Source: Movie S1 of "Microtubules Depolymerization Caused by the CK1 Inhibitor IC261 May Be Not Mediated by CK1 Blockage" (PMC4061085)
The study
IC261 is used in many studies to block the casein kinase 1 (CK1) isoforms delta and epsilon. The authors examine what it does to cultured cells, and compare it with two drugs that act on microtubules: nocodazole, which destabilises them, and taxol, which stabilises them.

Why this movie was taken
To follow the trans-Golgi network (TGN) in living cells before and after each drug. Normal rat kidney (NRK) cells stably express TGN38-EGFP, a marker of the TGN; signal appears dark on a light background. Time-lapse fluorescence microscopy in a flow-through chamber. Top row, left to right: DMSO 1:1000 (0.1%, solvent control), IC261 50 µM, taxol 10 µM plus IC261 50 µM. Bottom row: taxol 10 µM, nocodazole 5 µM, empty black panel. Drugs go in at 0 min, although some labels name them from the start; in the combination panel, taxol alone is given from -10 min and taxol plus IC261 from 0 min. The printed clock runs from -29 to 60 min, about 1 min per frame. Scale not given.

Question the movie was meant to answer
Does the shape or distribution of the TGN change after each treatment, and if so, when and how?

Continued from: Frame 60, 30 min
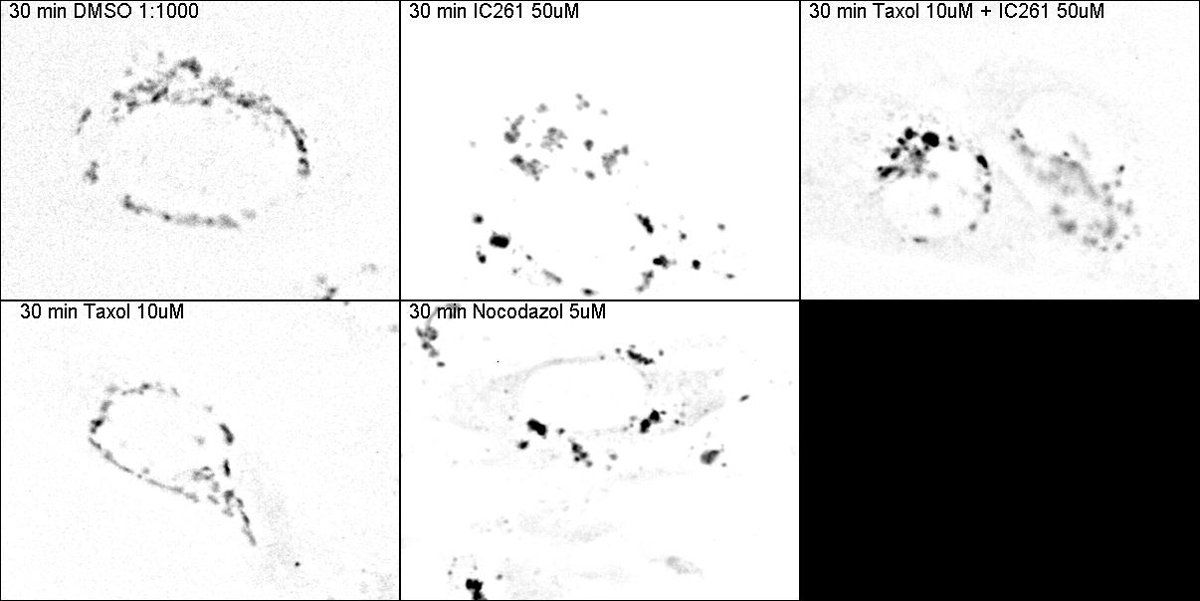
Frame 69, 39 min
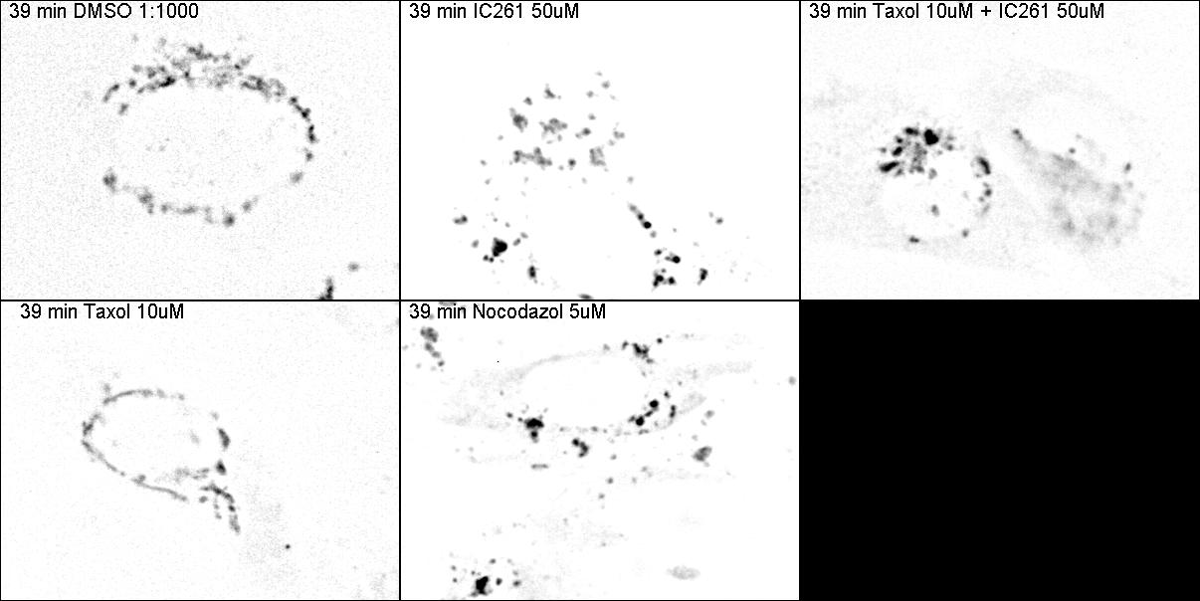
Nocodazole-treated TGN is now shedding small pieces into the surrounding cytoplasm. From about 33 min puncta multiply around the shrinking clumps and along the lower nuclear rim, and by 39 min one neighbour's dense mass has a halo of dots. Ongoing fission without tracks for retrieval would explain this, though some dots may be stranded endosomes carrying TGN38.

In the IC261 cell, the dense block loosens into a smaller core with satellites by 33 min, so the coarsening I noted was transient. The islands on the far side of the nucleus become more numerous, separate dots, and the spread widens slightly. The two drugs' patterns are converging, which supports a shared loss of microtubule organisation without proving it.

The control and taxol cells still make or show connections. In DMSO, a thin thread links two rim pieces from about 31 to 37 min and then fades; the gap between those pieces and the end of the cap stays open, so the ring does not close. Under taxol, beads along the rim look smoother again, so that beading may be reversible, though slight blur could help. The combination cell's rounded lumps look like short rods but stay juxtanuclear, consistent with partial protection; a focus shift at 31-32 min makes their shape less certain.

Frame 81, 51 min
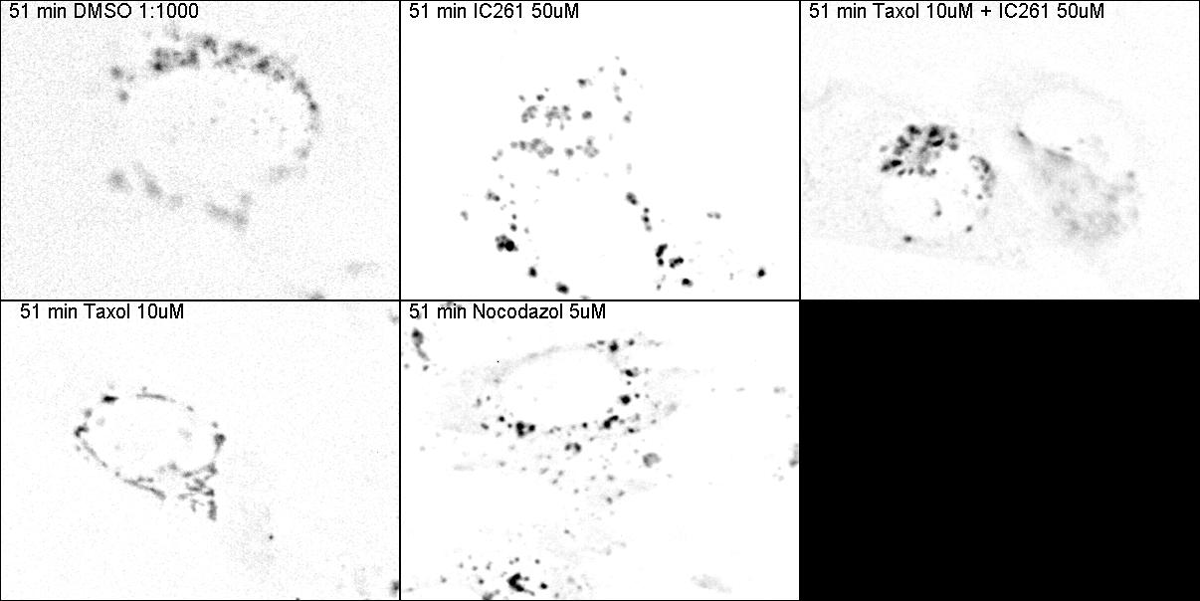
Nocodazole now redistributes TGN fragments as well as breaking them up. Beads leave the upper rim clump from about 42 min, and by 51 min rounded elements are spaced along the nuclear rim between the two formerly separate clumps. The opposite clump shrinks among satellites, and the neighbour's halo of dots widens. Continued fission and drift without tracks to gather the pieces would explain this.

In the IC261 cell, the remaining rim strand divides into dots and small puncta line the opposite rim. At 41 min an elongated fragment appears just outside an outlying rod, shifts outward within about a minute, rounds up and then stays almost still to 51 min. One jump that stops fits release and recoil at least as well as transport on a surviving track, and the piece may have risen into focus. The dense knot persists, however, making scattering uneven.

The combination cell's bundle resolves into many rounded granules but stays tightly juxtanuclear: taxol seems to preserve TGN position better than continuity. Taxol alone keeps elongated strands, though its tail draws in. The DMSO crescent stays in place; increasing defocus from about 43 min makes its gaps uninterpretable.

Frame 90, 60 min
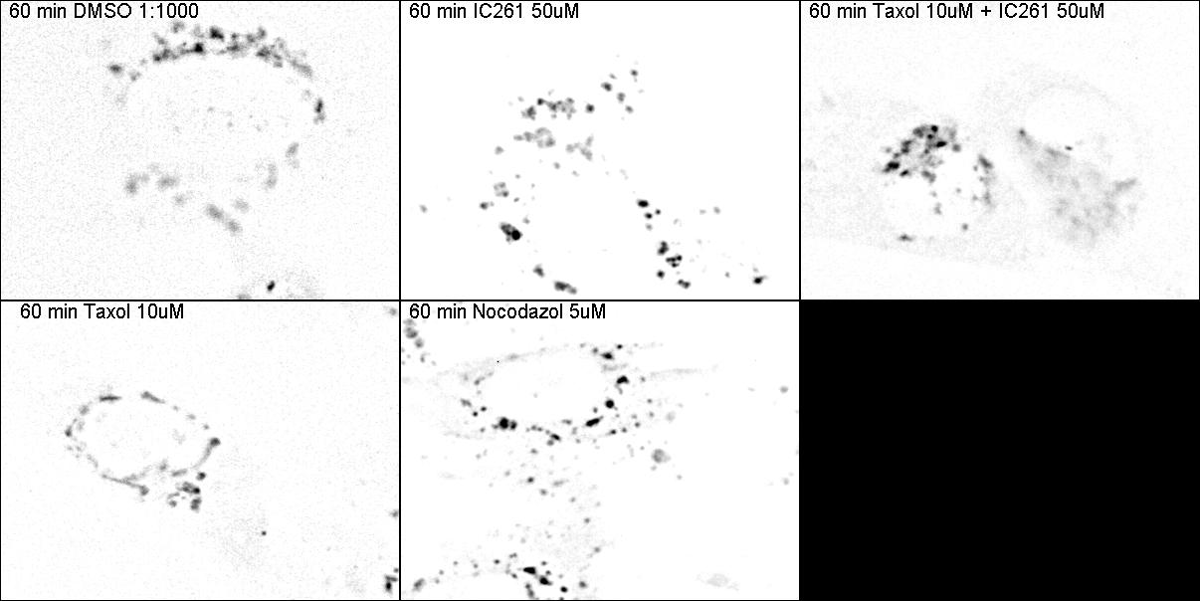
After an hour, IC261 and nocodazole both leave the TGN as separate elements that no longer rejoin. In the nocodazole cell, beads hold their spacing along the nuclear rim, so redistribution there has slowed. The neighbour's dense mass keeps dividing into blocks and dots. The IC261 cell's islands also barely move, but one outlying punctum creeps steadily outward throughout the interval. That pace is far below typical motor runs, so slow drift or cell spreading fits better than transport along microtubules.

The DMSO crescent sharpens again by 59-60 min as focus returns, still densely capping one side of the nucleus, although its opposite rim is patchy. Under taxol alone, perinuclear strands survive but the tail contracts into rounded blobs, so the combination cell's granules need not come from IC261. Its bundle nevertheless stays juxtanuclear. Together this supports IC261 acting through microtubule loss, with stabilised tracks preserving position, but the few cells shown and their unequal baselines leave direct membrane or kinase effects possible.

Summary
The TGN depends on microtubules: in other work, motors gather its membranes beside the nucleus and tubules link them. TGN38-EGFP shows this network is dynamic before treatment, with strands beading, parting, retracting and re-extending from -29 to 0 min while its perinuclear position holds. After IC261, the net begins to resolve into rounded elements at 4-7 min, loses about 40% of its strand length between 2 and 16 min (the DMSO cell loses about 5%), and forms separate islands by about 21 min that shift only slightly and spread modestly by 60 min. Nocodazole works by a different route: strands compact from 5-9 min, divide into puncta mainly at 24-30 min, and scatter pieces through the cytoplasm from 33 to 60 min. Under taxol alone, strands stretch into a tail that later contracts, but the perinuclear outline survives. In the combination cell, the bundle opens into lumps just before IC261 arrives, then becomes granular yet stays juxtanuclear. The DMSO TGN keeps its cap despite gaps along the opposite rim and intermittent blur. Loss of microtubule-based pulling and retrieval probably explains the shared fragmentation.

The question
Partly answered. IC261 fragments the TGN, starting by about 7 min and largely complete by about 16 min (compare -9, 7, 14 and 30 min), with limited spread by 60 min. Nocodazole begins to shorten strands at 5-9 min, yields clumps and puncta by 30 min, and disperses them by 60 min. Taxol changes continuity but not overall position. In the combination cell, the TGN is lumpy from the moment IC261 arrives but remains beside the nucleus at 30 and 60 min, consistent with partial protection; its blurred neighbour breaks into blobs. DMSO shows no comparable dispersal. Few cells, unequal baselines and focus changes limit comparison. Microtubules are not imaged here, but in the study's tubulin movie IC261 removes most filaments from CV-1 cells by 5-7 min, while taxol-pretreated cells still show them well after that. IC261 also binds tubulin's colchicine site (PMC7916759). The microtubule explanation is therefore well supported, though not shown in these same cells.

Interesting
1. IC261 and nocodazole start to act at similar times (4-7 versus 5-9 min), yet the IC261 net goes directly to small elements while nocodazole strands compact first and divide only at 24-30 min. Dose, the speed of microtubule loss, the looser starting net, or an added effect on membranes or kinases could each explain this. Confidence is moderate for the timing, low for the cause. Test: image microtubules and TGN together in the same cells across doses, adding a structurally unrelated CK1 inhibitor.

2. Nocodazole-treated strands shorten before they fragment (5-20 min), in the main cell and in its neighbours, while focus is steady from 7 min. This could be elastic recoil once pulling stops. Confidence is moderate; cell movement and the field edge contribute. Test: z-stacks, laser cutting of single tubules, and acute dynein or kinesin inhibition.

3. Taxol preserves TGN position better than continuity, most clearly in the combination cell. Anchoring near the nucleus and ribbon linkage may need different microtubule properties, such as stability versus dynamics. Confidence is low, because the combination panel's breakup began before IC261 and its baseline was dense. Test: score position and connectivity separately in many cells, using photobleaching recovery to measure continuity.

